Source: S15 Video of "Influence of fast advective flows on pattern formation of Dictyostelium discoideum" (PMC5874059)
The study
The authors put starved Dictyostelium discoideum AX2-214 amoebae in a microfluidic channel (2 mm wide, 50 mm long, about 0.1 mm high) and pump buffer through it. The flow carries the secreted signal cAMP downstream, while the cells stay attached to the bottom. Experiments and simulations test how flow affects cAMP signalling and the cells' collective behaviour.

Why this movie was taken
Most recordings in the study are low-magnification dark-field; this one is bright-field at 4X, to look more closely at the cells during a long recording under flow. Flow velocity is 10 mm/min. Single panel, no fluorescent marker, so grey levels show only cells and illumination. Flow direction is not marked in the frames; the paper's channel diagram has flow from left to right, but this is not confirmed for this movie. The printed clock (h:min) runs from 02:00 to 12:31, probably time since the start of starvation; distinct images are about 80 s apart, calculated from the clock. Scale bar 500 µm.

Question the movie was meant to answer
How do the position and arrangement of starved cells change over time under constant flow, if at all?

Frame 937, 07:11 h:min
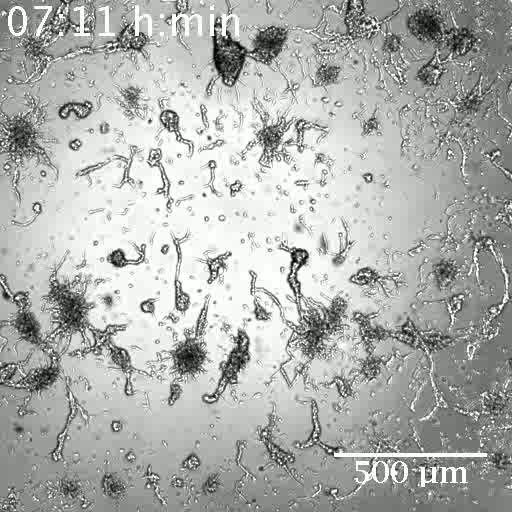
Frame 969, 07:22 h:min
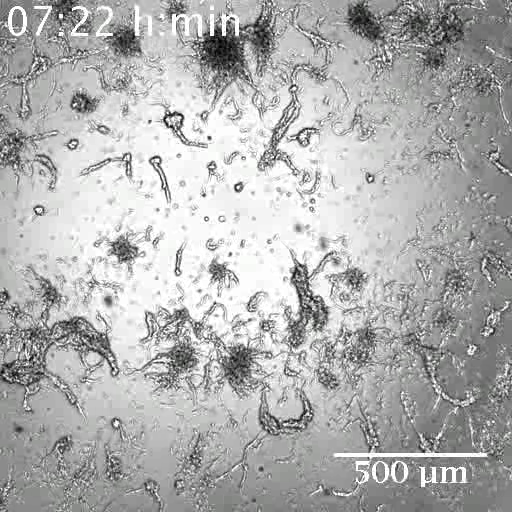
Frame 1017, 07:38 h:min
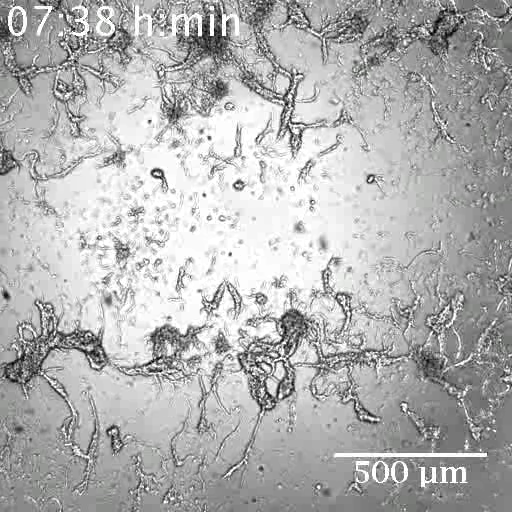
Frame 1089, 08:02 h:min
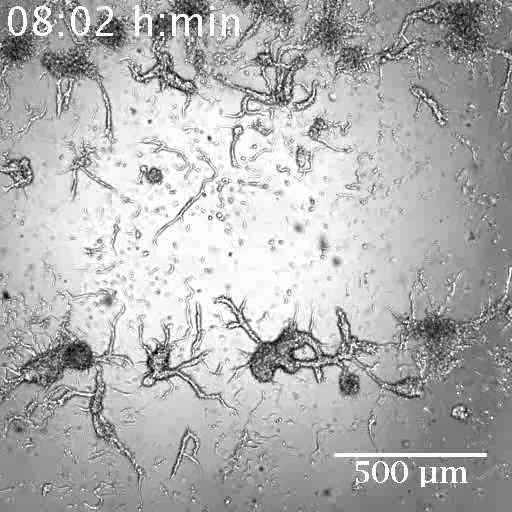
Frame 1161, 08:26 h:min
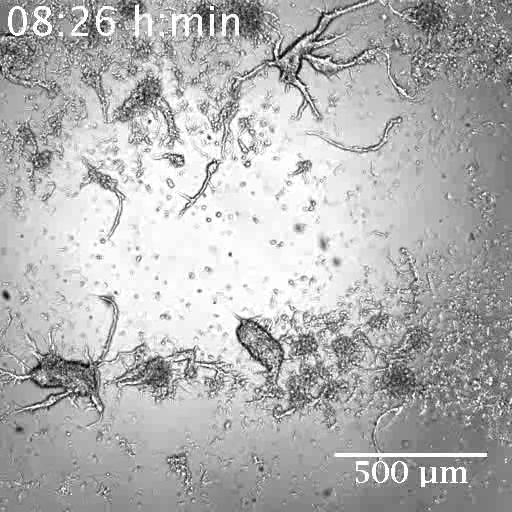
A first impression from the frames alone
Even large aggregates repeatedly open into radial cells and re-form, in loosely shared rounds, before becoming stable. Seen: compact bodies turn grainy, sprout elongated cells in all directions, partly scatter and regroup. Loosening comes in loosely shared rounds near 07:13, 07:43, 08:07 and 08:41, and after about 08:50 the large bodies stay together. Known: cAMP relay waves recur every few minutes, so one round is much longer than one wave. Inference: a slower process may gate cohesion, such as intermittent loss of the cAMP gradient by washout, desensitisation, or adhesion that matures late. Some neighbours do the opposite at the same moment, so a single jolt from the pump or stage fits poorly. The coordination is only partial.

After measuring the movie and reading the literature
Young amoeba mounds burst open and regroup
In one film of starving slime-mould amoebae under flowing buffer, compact cell clusters in five of six watched areas burst open into radiating cells that gathered again, with only loosely shared timing, before permanent round mounds formed at about nine hours.

What could not be tested comes first. No pump or handling log, cAMP reading or adhesion mutant exists for this film, the other films opened are too coarse to show single aggregates, and I did not track one body through several cycles. Cause is therefore open.

What is seen is real. Between about 06:05 and 09:00 compact clusters of amoebae come apart and their cells gather again. The clearest is the lower-right body: a smooth, stream-fed mass at 08:02 becomes a dark granular disc, sprouts cells in every direction by 08:07, scatters, and by 08:22 is a smaller compact body beside new clumps. Bodies at the upper edge do likewise from 07:13 and 08:40. Optical flow shows outward motion then, against a background of inward motion, without image drift. Five of six watched regions opened at least once and four of six at least twice, or three of six within 07:00-08:50. The lower-left body loosened but kept its core, so the claim does not cover all large aggregates.

The rounds are weaker than first reported. At 07:04-07:14, five of six regions peak, three strongly; this is the only round clearly above chance in the field mean. At 08:04-08:20 four of six do, at 08:37-08:41 three of six, at 07:40 one. Small clumps also opened at about 06:05-06:20. Overall motion dips at 05:46, 07:04 and 07:56, but three uneven cycles do not make a rhythm. Against shuffled timing, coordination in the reader's window gives p=0.06, 0.085 or 0.012 by measure, and a quiet control window scored p=0.004 in one version. Coordination is suggested, not established. Stability comes nearer 09:00 than 08:50.

The most economical account, inferred, is that aggregates at this age are still reversible: when a centre loses its pull cells leave, and later adhesion locks the mound. Hourly handling is a live rival, since the reservoir would drop about 3 mm per hour (arithmetic).

The paper does not describe this behaviour in the passages read. Its Fig 16 prints grainy radial bodies without comment and outlines a cone containing cells that one body had just scattered. The nearest work opened reports stream breaking and arrest of a mutant as loose aggregates. Ten searches found no report of wild-type aggregates bursting and regrouping, though older mutant work, recalled but not checked, may be close. A replicate with logged handling, with and without flow, would decide it.

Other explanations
1. A real hour-scale collective cycle. For: troughs at 05:46, 07:04, 07:56 and clustered openings. Against: three cycles, motion peaks 55 and 81 min apart, only the 07:12 round clearly above chance, control window failed with 16 blocks. About 0.15.
2. External disturbance such as reservoir top-up, temperature or pump. For: the Methods imply about 2 uL/min, or about 3 mm per hour of level in a 7 mm wide reservoir (my arithmetic), so refilling is plausible; brightness steps at 07:15 and 08:15 lie near openings. Against: openings staggered by tens of minutes, neighbours do the opposite, no image shift. No log exists. About 0.2.
3. Geometry: bodies under a 0.1 mm ceiling flatten and spread. For: channel height is similar to body size. Against: the final mounds stay compact. About 0.1.
4. Flow shear tearing bodies apart. Against: sprouting is in all directions; the paper puts stress far below detachment level. About 0.03.
5. Focus, drift or display artefact. Against: sharp neighbours, individual cells seen leaving, shift below 1 px. About 0.02.

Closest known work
Nearest opened: PMC6592521 (passages read): wild-type streams break at about 10 h, a process regulated by counting factor; tert-null streams break while aggregating. Same: loss of cohesion during aggregation. What is left as new: compact wild-type bodies bursting radially and their cells regrouping, under flow, before a stable stage.
PMC4404348 (passages read): tgrC1-null arrests at the loose-aggregate stage; TgrC1 expression starts at the mound stage. Differs: no cycles of opening in the passages read.
PMC3783435 (searched for dispersal terms, no match).
PMC6478855 and PMC6345914 (openings only): cAMP waves in aggregates and mounds. PMC3547869 (opening only): periodic cell-contact changes during chemotaxis.
From memory only, not verified: loose-aggregate mutants described as dispersing and reaggregating. If that holds, this is a new case of a known kind.

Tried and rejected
Focus or drift artefact: no shift above 1 px, single cells seen leaving. A sharp common trigger: opening times are spread over tens of minutes. A field-wide 07:43 round: no peak. Synchrony p-values as proof: the quiet control reached p=0.004 with 16 blocks. S14 spot dips: run ended before its control. Motion energy alone: it rises with the number of separated cells and mixes first streaming with dispersal.

